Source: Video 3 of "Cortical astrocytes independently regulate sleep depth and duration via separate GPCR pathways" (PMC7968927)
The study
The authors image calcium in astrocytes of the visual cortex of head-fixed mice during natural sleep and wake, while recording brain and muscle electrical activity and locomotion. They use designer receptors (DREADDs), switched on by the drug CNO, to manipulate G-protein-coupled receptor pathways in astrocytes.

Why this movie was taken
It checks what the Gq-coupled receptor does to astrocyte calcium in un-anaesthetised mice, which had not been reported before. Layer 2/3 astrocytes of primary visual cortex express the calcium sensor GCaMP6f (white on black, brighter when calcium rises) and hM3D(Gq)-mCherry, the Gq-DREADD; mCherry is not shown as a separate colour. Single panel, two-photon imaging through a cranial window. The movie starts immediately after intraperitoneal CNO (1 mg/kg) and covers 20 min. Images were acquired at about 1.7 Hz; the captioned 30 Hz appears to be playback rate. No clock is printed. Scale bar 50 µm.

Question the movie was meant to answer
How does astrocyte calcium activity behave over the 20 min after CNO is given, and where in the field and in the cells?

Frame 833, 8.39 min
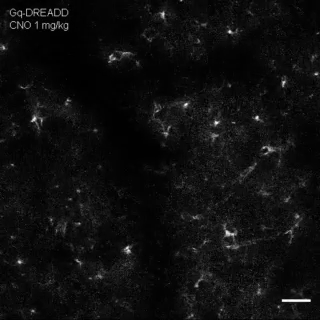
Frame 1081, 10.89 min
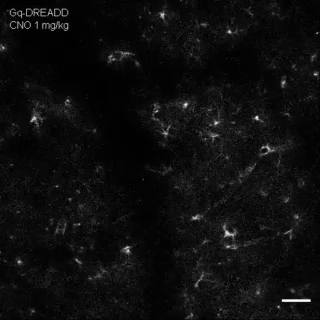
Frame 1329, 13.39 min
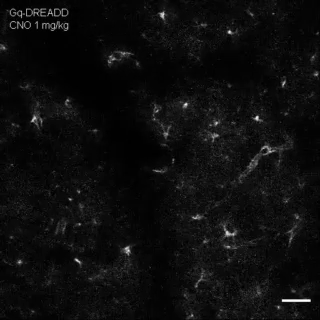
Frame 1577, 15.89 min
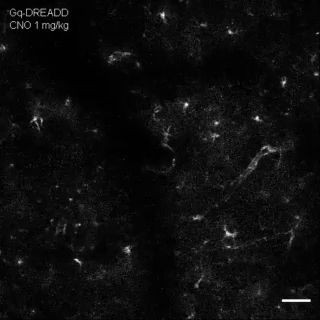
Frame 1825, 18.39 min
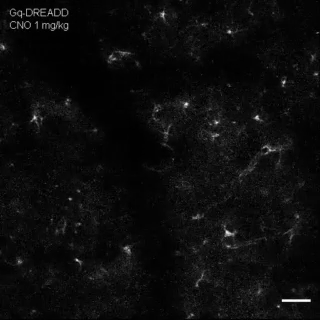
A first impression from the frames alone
After an early active phase the astrocytes stop producing calcium events for about 12.5 min, under what should be continuing Gq drive. Frames: large shared GCaMP6f rises near 1.8, 3.5, 3.9 and 4.2 min, smaller ones near 4.9 and 5.2 min and a last one near 7.06 min are followed by a nearly constant image to 20 min, without shared rises or clear single-cell flares. Knowledge: Gq-IP3 signalling is usually expected to raise calcium and its event rate, and CNO is expected to act for longer than this movie. Inference: a receptor used to activate astrocytes may, after minutes, clamp or occlude their calcium dynamics, including responses to endogenous noradrenaline. Candidates are store depletion, IP3-receptor inactivation and receptor desensitisation. Calling this manipulation simple activation would then be misleading. Earlier notes say that comparison movies without DREADD and with Gi-DREADD keep showing events, which argues against a general CNO effect. Low arousal in this one animal is still possible.

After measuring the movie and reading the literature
Gq-activated astrocytes flare briefly, then nearly fall silent
After a drug switches on an artificial Gq receptor, astrocytes in one mouse's visual cortex show calcium bursts for about seven minutes and then almost stop signalling, which the source paper itself reports as a main result in several mice.

What could not be tested comes first. This is one animal, with no behaviour trace, no baseline before CNO and no second Gq movie, so the movie alone cannot show cause.

The astrocytes flare together and then nearly stop. Shared rises occur at 1.8, 2.2, 3.5, 3.9, 4.2, 4.9, 5.2 and 7.0 min. All 97 bright regions measured had an event before 7.5 min; 15 had one afterwards and 3 after 10 min. Both sides of the dark band quieten. The reader's 'all stop for 12.5 min' is slightly too strong: 12.6 min pass without a burst reaching 10% of regions, but 10.7 min at a 5% threshold, because a faint flicker occurs at 9.3 min.

Imaging failure is unlikely: no repeated frames, about 0.1 pixel of drift, sharp branches and little clipping. Injected events that double local brightness were found in 54 of 60 cases, but half-size ones in only 2 of 60, so weak activity is untested.

The two comparison movies keep bursting, with longest gaps of 5.2 min (endogenous) and 6.0 min (Gi with CNO) at the same 5% threshold. Local events between bursts do not separate the movies. Late brightness exceeds the early trough in 63 of 74 regions chosen on the trough, but is below the first frames, so a raised resting level cannot be claimed from this movie alone.

The likeliest reading is that prolonged Gq drive suppresses astrocyte calcium dynamics after a brief rise. This is the paper's own section title. It reports a 5-10 min rise and then 97.3% fewer events for 2-3 h, citing this movie. Figure 6C-D plots it; the supplement adds three doses, persistently raised fluorescence in three mice, and slices that ignore a second dose of wake transmitters. CNO without the receptor had no significant effect, although four of six mice were lower. Mice were awake about half the time during the silence, so low arousal is a poor explanation.

Amygdala photometry has since reproduced the rise and long quiet, and a review restates it. Which step fails is inferred, not tested: stores, calcium entry, receptor or IP3 receptor. Loss of the noradrenaline response in vivo was not directly tested either. The finding is real, well read by the first reader and already published.

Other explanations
1) Low arousal or sleep. For: no behaviour shown in Video 3. Against: Video 1 spans sleep and wake and its longest burst gap is 5.2 min; the paper's silence lasts 2-3 h while mice are awake about 45-60% of the time. About 3% as main cause; it may lengthen the gap.
2) General CNO effect. For: in CNO-only mice 4 of 6 are lower, the lowest near -50%. Against: not significant, far from -97%; Gi+CNO keeps bursting and its group rate rises. About 1%.
3) Imaging artefact. For: field mean declines slowly from 15 to 12. Against: no drift, clipping or frozen frames, structures sharp, injected large events found. About 1%.
4) Indicator ceiling hiding events. For: authors suggest clamping at saturating levels. Against: late field mean about 14, peak 46 at 1.8 min. About 3% for the whole field; not excluded in single bright spots.

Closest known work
Nearest: PMC7968927 (source, opened): same movie, same claim, same candidates, same warning; nothing of substance left as new. PMC13061616 (opened at search words): hM3Dq in amygdala astrocytes, photometry; calcium rises within about 10 min, then low for at least 2 h, possibly by store depletion; other region and method. PMC10083367 (review, opened at search words): restates the silencing and links it to receptor desensitisation. PMC8451082 (opened at search words): Gq and Gi DREADD in hippocampal slice; no in vivo silencing in the passages read. PMC12490766 (opened at search words): only citations returned, no matching result.

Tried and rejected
Noise first estimated over the whole movie, which could hide late events; redone on the quiet phase with injected events. Brightness first compared in pixels chosen on the late image, which is biased (ratio 1.86 for regions chosen that way); redone with regions chosen on the trough (1.47). An earlier comparison of gaps used unequal thresholds; redone with one threshold for all movies. Rate of local events between bursts did not discriminate: 1.04 per min here, 1.15 in the Gi movie, 3.75 in Video 1 where coloured overlays inflate it. Low-prominence peak finding in Video 2 picked up noise. Frozen frames, drift, clipping and focus loss rejected.

